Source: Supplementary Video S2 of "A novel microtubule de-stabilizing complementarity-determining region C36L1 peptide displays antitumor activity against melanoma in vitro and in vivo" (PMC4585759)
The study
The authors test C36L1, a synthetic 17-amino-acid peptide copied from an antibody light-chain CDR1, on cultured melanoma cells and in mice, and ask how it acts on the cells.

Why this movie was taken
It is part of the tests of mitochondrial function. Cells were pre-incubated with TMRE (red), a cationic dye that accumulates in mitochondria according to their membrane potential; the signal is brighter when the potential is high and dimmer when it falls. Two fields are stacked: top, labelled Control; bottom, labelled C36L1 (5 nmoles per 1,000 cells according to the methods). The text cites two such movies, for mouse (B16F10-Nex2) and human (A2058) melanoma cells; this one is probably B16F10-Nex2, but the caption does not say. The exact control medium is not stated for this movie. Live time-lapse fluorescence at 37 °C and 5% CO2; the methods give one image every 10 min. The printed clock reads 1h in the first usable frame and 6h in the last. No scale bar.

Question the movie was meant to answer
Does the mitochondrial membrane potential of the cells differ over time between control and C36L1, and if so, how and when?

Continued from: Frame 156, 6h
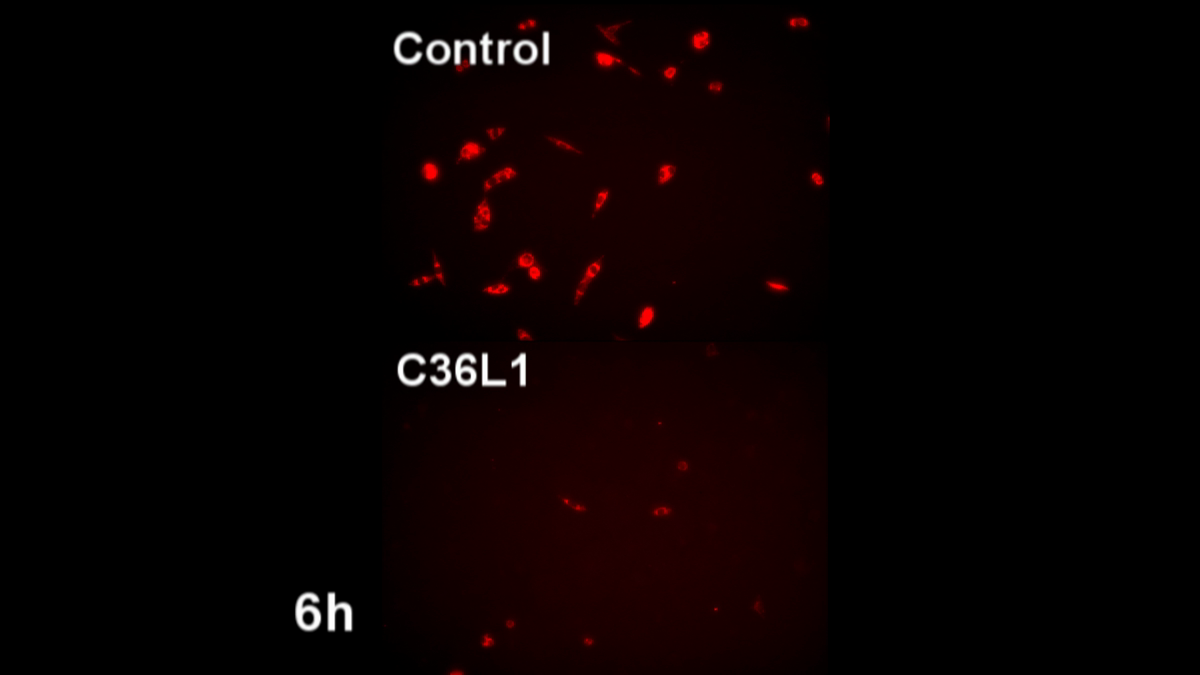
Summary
Melanoma cells charge the mitochondrial inner membrane by respiratory proton pumping, and TMRE accumulates according to that potential, with plasma-membrane potential (PMC4942067) and cell thickness also affecting brightness. At 1h and 2h both populations hold dye around dark nuclei, change shape and gain TMRE: summed cell signal rises about 1.4-fold in each while the haze between cells darkens. During the 2h reading treated cells begin to lose TMRE one at a time, some abruptly and others over several frames. From its peak, the treated sum is down by almost half in the early 3h reading, by about two thirds at the start of 4h, and by about nine tenths at the end. Detectable treated cells fall from about 32 to 16 late in the 4h reading, 12 at 5h and 8 at the end. One of two spindle cells vanishes by 3h; the survivor, with mitochondria on both sides of its nucleus, lasts for hours. Some survivors hold or regain signal.

Almost all control cells stay charged to 6h while elongating, forming chains, retracting and rounding; one bright round cell dims late. Several control cells round up and become two bodies from one image to the next, probably by division. One pair moves apart, but most pairs close up again, so completed cytokinesis is unproven. Respiratory inhibition, uncoupling, pore opening and plasma-membrane failure could all explain the treated loss. Other work reports that C36L1 depolymerizes microtubules and that a related peptide, Rb44, does so and lowers TMRE in B16F10-Nex2 cells within 6 h (PMC6355703); this movie does not show microtubules.

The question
Yes: the populations differ over time. TMRE rises equally in both to about 2h, diverges during the second half of the 2h reading, is clearly separate at 3h, and is lost from most treated cells by 5h to 6h, while control total keeps rising slowly. The comparison of 2h, 4h and 6h shows this best. The movie answers when and in which direction the signal changes clearly, but answers the question of potential itself only partly. Progressive depolarization is the best reading, yet there is one field per condition, no plasma-membrane or viability marker, and no uncoupler calibration. Equal illumination and display scaling are not stated, and the brightest cells are saturated. Times follow the printed clock; the file holds about 62 distinct images, which at one per 10 min would span about 10 h. Neither the molecular cause nor cell death is shown.

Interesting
1. Treated cells fail at different times and speeds, and a few resist. Peptide uptake, cell-cycle stage or respiratory reserve might set each cell's threshold. One early loser fades just after rounding and becoming two-lobed. I am confident of the staggering, not its cause. Single-cell TMRE traces with labelled peptide and a cell-cycle reporter would test this.

2. The large spread treated cell fades from 4h to 5h while keeping much of its footprint, then loses the rest in one step, so potential may fall before gross shrinkage. Other lower-field cells leave smaller signals, from compaction or partial dye loss, and one regains summed signal after dimming. I am moderately sure of the first pattern. A membrane marker, annexin V and a viability dye would order depolarization, shrinkage and death.

3. Cells in both fields brighten to 2h while the background darkens; afterwards the control background keeps falling but the treated background nearly levels off as its cells fade. Dye moving from medium into charged mitochondria, with less net uptake in treated cells, would fit. Cells brighten by different factors, so a single display gain cannot explain it. Confidence is moderate. Raw intensities, a volume dye, and oligomycin and FCCP calibration would help separate uptake, potential and thickening.

